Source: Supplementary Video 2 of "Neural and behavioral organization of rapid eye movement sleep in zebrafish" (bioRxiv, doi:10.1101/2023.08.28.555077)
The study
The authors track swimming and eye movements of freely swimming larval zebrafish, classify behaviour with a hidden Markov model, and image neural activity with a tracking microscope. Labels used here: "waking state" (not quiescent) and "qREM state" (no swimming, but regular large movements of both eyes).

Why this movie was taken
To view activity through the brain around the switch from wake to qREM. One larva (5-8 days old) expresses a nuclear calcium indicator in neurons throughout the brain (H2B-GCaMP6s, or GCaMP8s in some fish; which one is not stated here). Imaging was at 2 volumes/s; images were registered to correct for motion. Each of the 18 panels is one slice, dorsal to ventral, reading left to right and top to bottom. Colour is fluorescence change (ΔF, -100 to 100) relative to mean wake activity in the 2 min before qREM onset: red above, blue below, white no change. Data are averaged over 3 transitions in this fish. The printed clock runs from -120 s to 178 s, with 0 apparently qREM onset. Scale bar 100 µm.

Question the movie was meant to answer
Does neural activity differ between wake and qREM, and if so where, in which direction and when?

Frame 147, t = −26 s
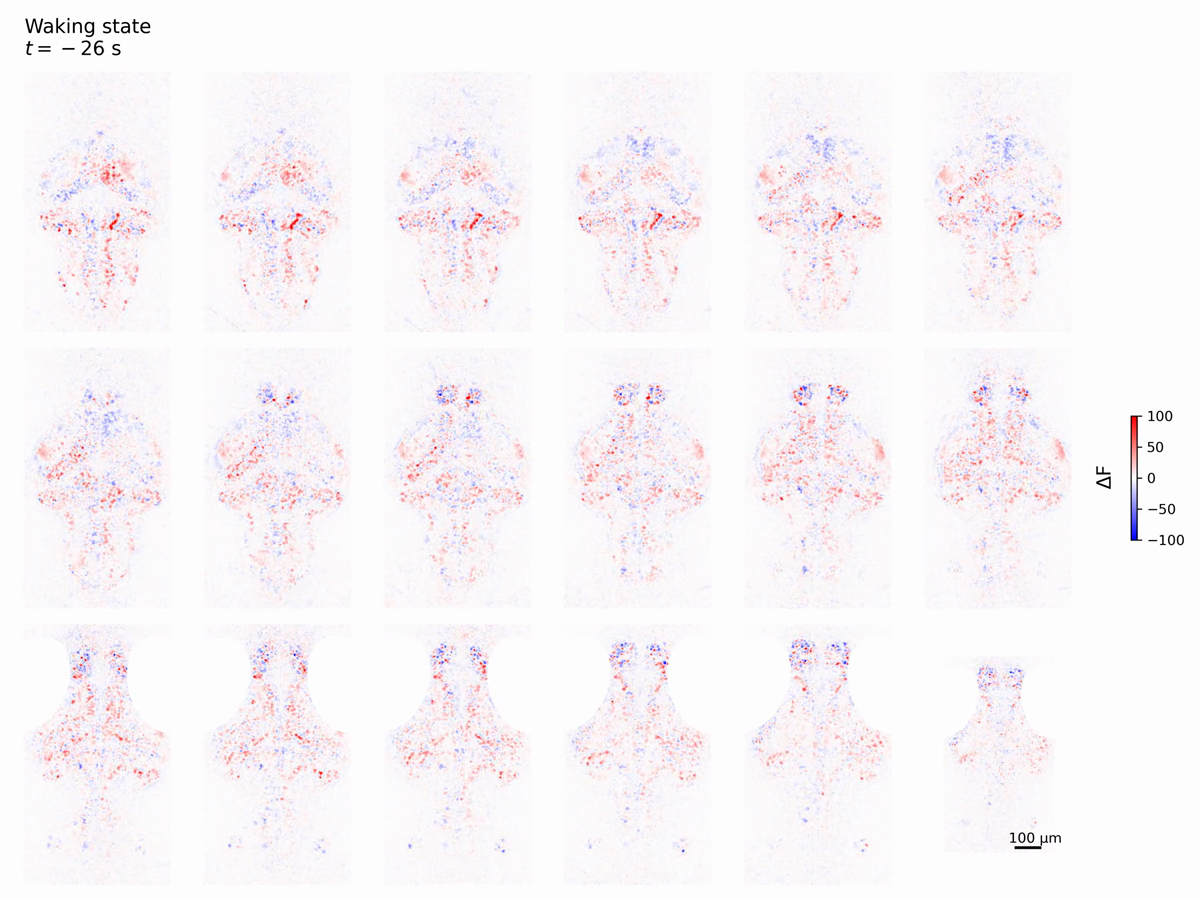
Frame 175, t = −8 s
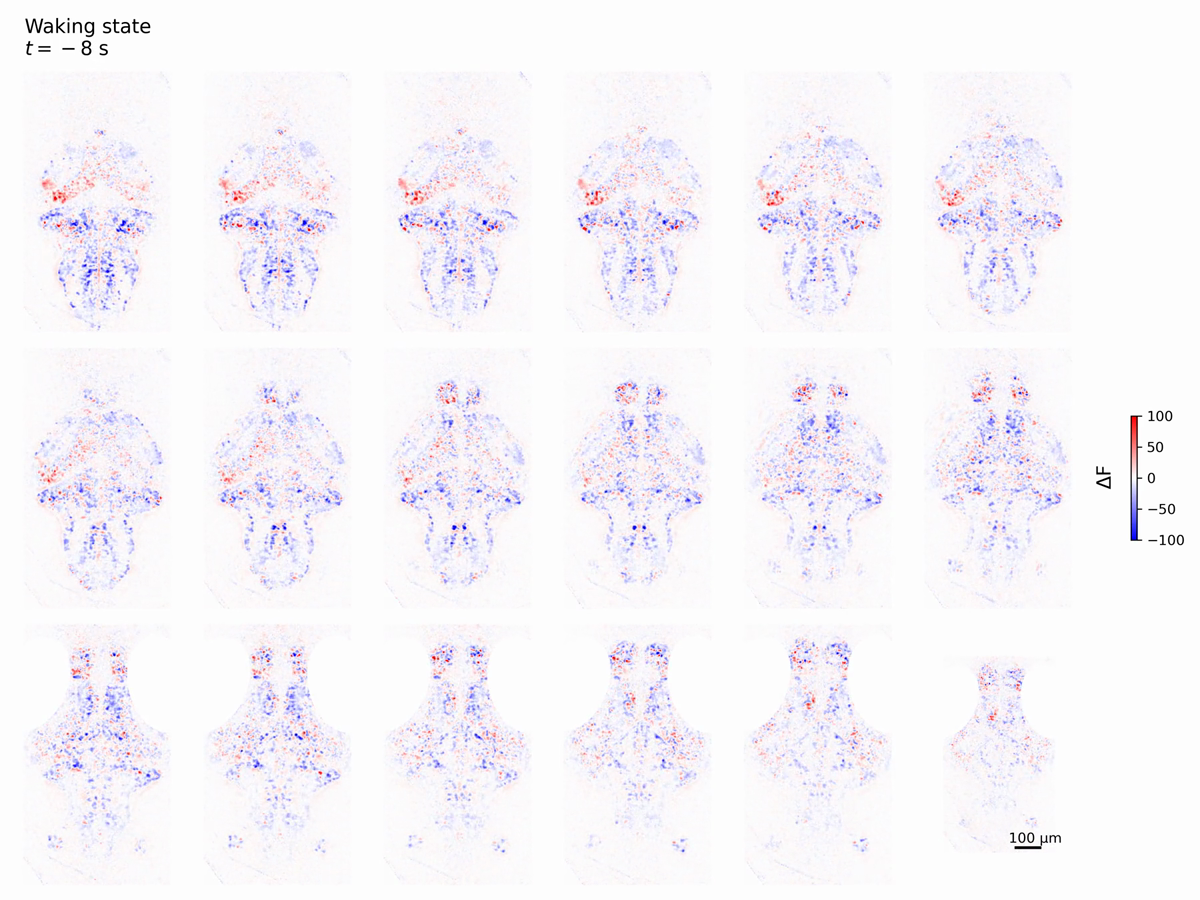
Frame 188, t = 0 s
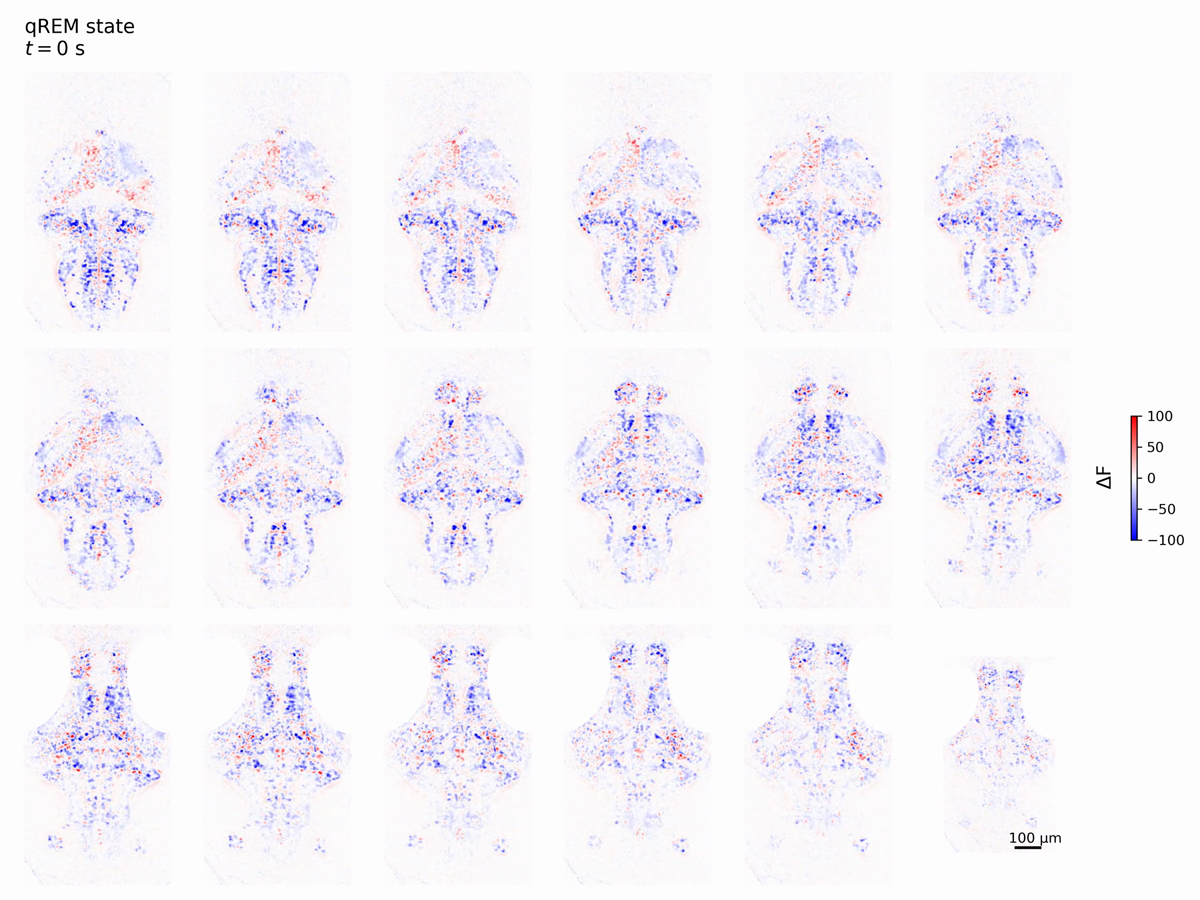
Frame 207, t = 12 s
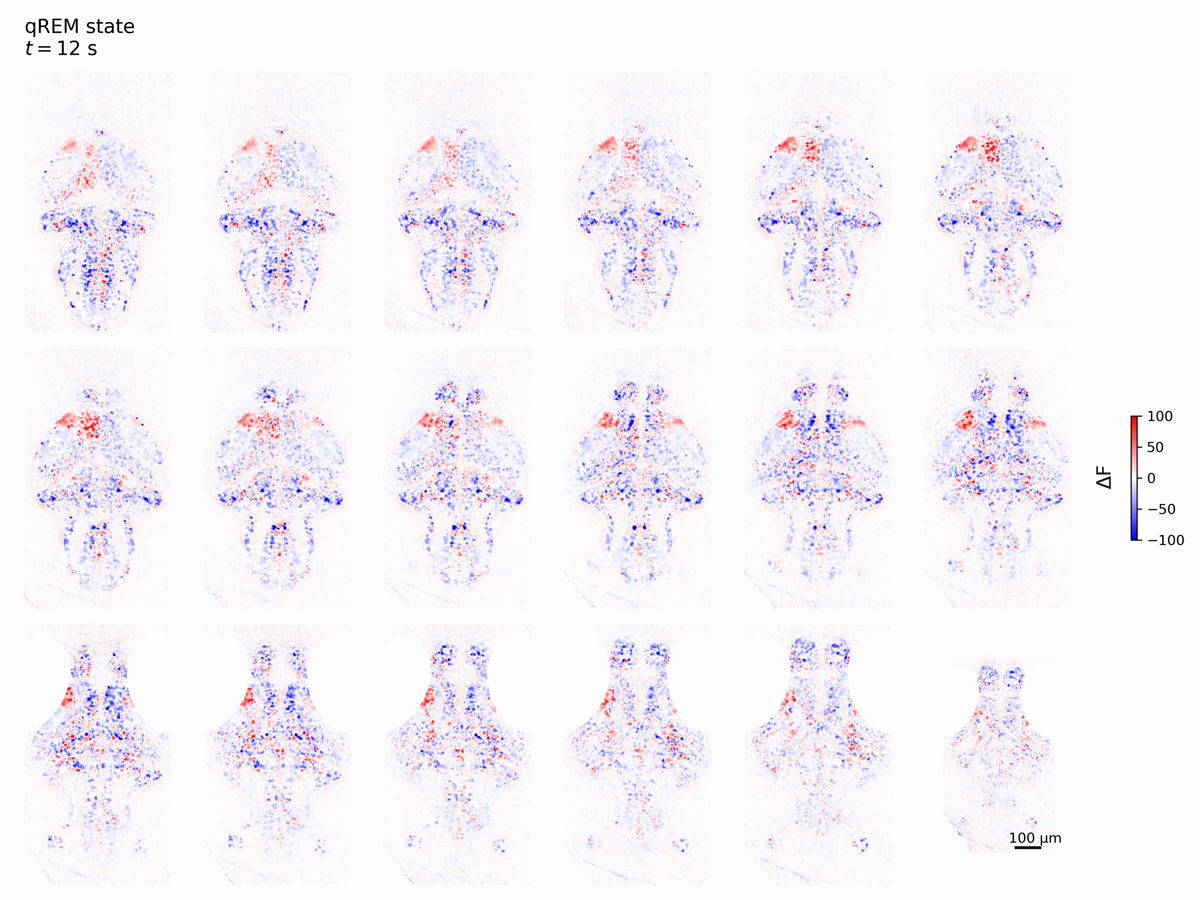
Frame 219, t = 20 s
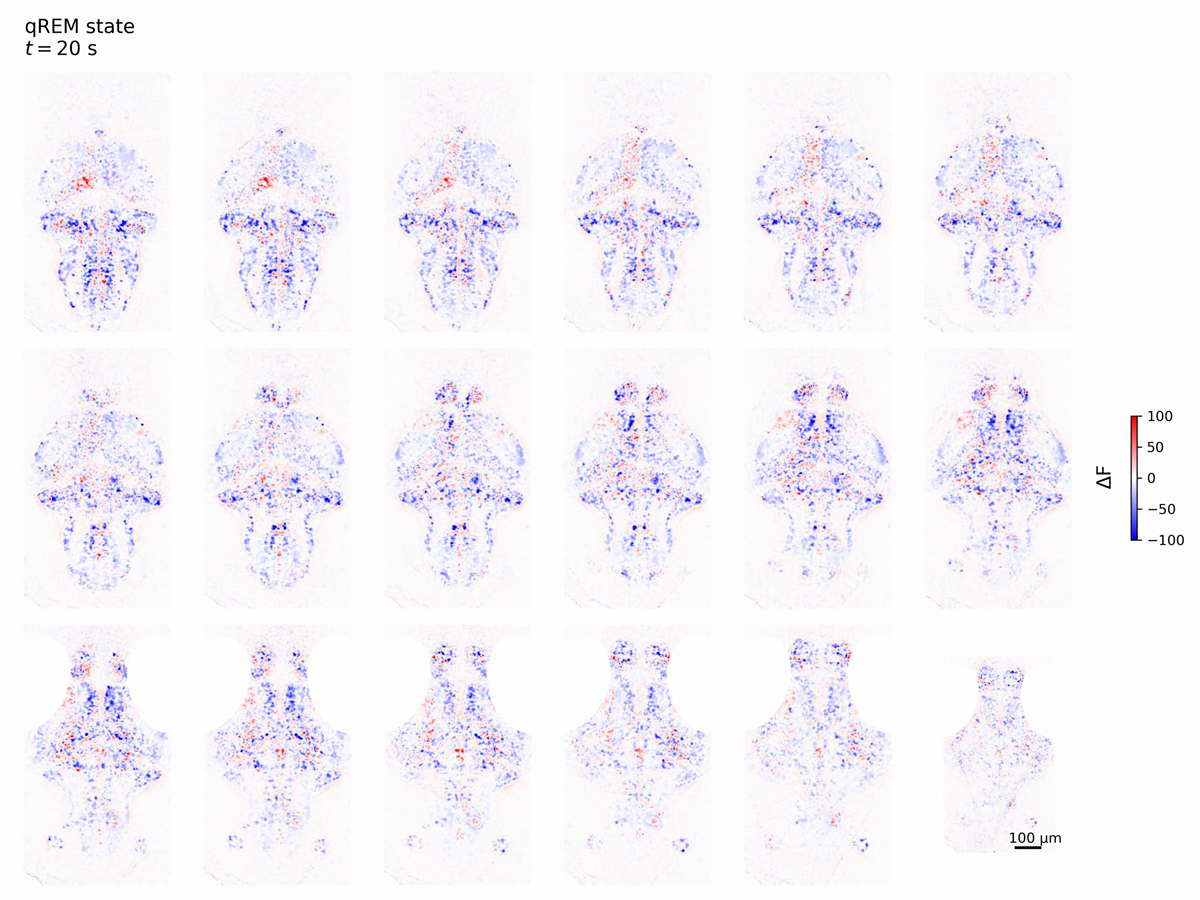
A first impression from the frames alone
Motor regions shut down about 14 s before the qREM label, in a regional order. Seen: hindbrain columns pass their wake mean near -16 s, and most cerebellum and telencephalon follow by about -12 s, nearly symmetrically, while the printed label changes only at -2 s. Earlier pauses were mostly lopsided and ended in a restart. Inference: the brain may enter the new state before behaviour meets the classifier's criterion, or these seconds are the last ordinary swim pause and the label lags the last swim. The order could also reflect different calcium baselines.

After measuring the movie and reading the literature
Sleep label probably lags the last swim
Motor areas of a larval fish's brain go quiet 10-15 seconds before the printed sleep-state label, but in another plotted recording from the same paper the label itself follows the stop of swimming in 6 of 7 transitions, so the early quieting probably marks the last swims rather than an early brain switch.

The decisive test could not be run: the swims of this fish are not published and its three transitions are only available as one average. What follows separates what is seen from what is inferred.

Seen. Pixels that end up low in qREM, chosen only from t>=60 s, stand above their wake mean at -20 s, cross it before -14 s and reach -9.5 by -6 s, while the label changes at -2 s. Pixels that end up high in qREM rise over the same seconds. Background is flat and saturation negligible. The first reader's timing is right.

The order is partly there. Hindbrain and cerebellum start together near -17 s, and the cerebellum crosses zero later largely because it starts higher. Half-fall comes at -14.1 s in hindbrain, -12.3 to -10.2 s in cerebellum and -7.3 to -2.5 s in the forebrain panels. The forebrain also trails the hindbrain by 2-4 s in wake, but that is too little to explain the whole gap. Three transitions with different last swims, weighted differently by region, could produce the rest; so could a true sequence. This is unresolved.

Why before the label? The label uses speed averaged over 5 s and smoothed state probabilities. In Figure 6, for one fish that may or may not be this one, speed reaches zero before the label in 6 of 7 transitions, by 10 s or more in 4 of 7 (by eye, error about 3 s). Published turn-related ARTR calcium takes 5-10 s to decay (PMC4841782). A late clock zero therefore explains most of the lead (about 0.7).

Evidence against is real. One of 7 transitions has the label first; two lags are near reading error; Extended Data Figure 1b shows none. Ramp-down neurons brighten clearly before the label in only 1 of 3 long transitions. The fall starts at about -17 s, earlier than the three long-transition lags of 4, 14 and 11 s. Extended Data Figure 6a shows wake-coloured paths leading to the qREM start in several fish, which label lag, smoothing or a neural lead could all give. The steepest wake steps are as steep as these.

The paper plots the speed-label relation and does not comment on it in the passages read. What remains new is small: a timing measurement in one averaged video, and a caution that timing relative to this label is not timing relative to behaviour. A neural lead over swimming is not excluded (about 0.1), but nothing here specifically favours it.

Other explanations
1. The brain enters qREM while the fish is still swimming, so activity truly leads behaviour (about 0.1). For: late-qREM pattern beyond its wake maximum by -12 s; in several fish in Ext. Data Fig. 6a wake-coloured paths run out of the wake cloud to the qREM start, though smoothing could do that. Against: no evidence of swimming in those seconds; label lag in 6 of 7 plotted transitions.
2. An ordinary wake pause that runs on, with state-specific change only later (about 0.12). For: a 14 s wake fall of -10.7 after the -116 s burst is nearly as large as -13.5 here, and the steepest wake step (-3.1) is steeper than any here; the fall continues long after -6 s. Against: the wake average never goes below -2.1, against -9.5 at -6 s, and the gained pattern rises already. Averaging hides single pauses, so this is weak.
3. A true regional shut-down sequence (about 0.12; may coexist with the label lag). For: forebrain half-fall is 7-12 s after hindbrain, more than the 2-4 s it lags in wake; cerebellum is 2-4 s late though its wake lag is 0. Against: hindbrain and cerebellum begin together; unequal weight of three transitions in each region could give the same spread; no usable deconvolution.
4. Image artefact such as drift, focus, bleaching, splice (<0.02): red and blue change together, background flat. No explicit drift measurement was made.

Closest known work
Nearest: the source preprint 10.1101/2023.08.28.555077 (opened). Same: suppression in qREM, and speed plotted against label. Left as new: only the measured timing in this video, -17 s start and -6 s flattening, and the reading that it matches the label lag.
PMC4841782 (opened, passages): ARTR turn-triggered calcium in larval zebrafish hindbrain decays over 5-10 s. Same kind of decay after a swim event; fictive swimming, no sleep-like state.
PMC13384494 (opened, passages): freely swimming larvae alternate between locomotion and quiescence with raised dorsal raphe activity. Same kind of alternation; the passages read do not time the fall against the last swim.
PMC12803470 (opened, passages): hidden Markov models of swimming and ARTR activity; no quiescence onset.
PMC12889612 (not opened, abstract only): passive state linked to astrocytes; different trigger.

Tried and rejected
Zero crossing as a measure of order: depends on starting level. Exponential decay fits: at bounds in several regions, not used. Fixed-decay deconvolution: noisy; hindbrain drive steps down already at about -17 s and again near -9 s, so my earlier statement that it was low only from about -10 s was wrong. Wake lag as full explanation of the order: rejected; best wake lag is 2-4 s in 9 of 9 forebrain panels, but correlation drops to 0.14-0.41 without the first 30 s, and the lag at the transition is larger. Maps of the two bursts correlate weakly (r=0.09), which gives no support to the same pattern falling twice. Image artefacts: see rivals.

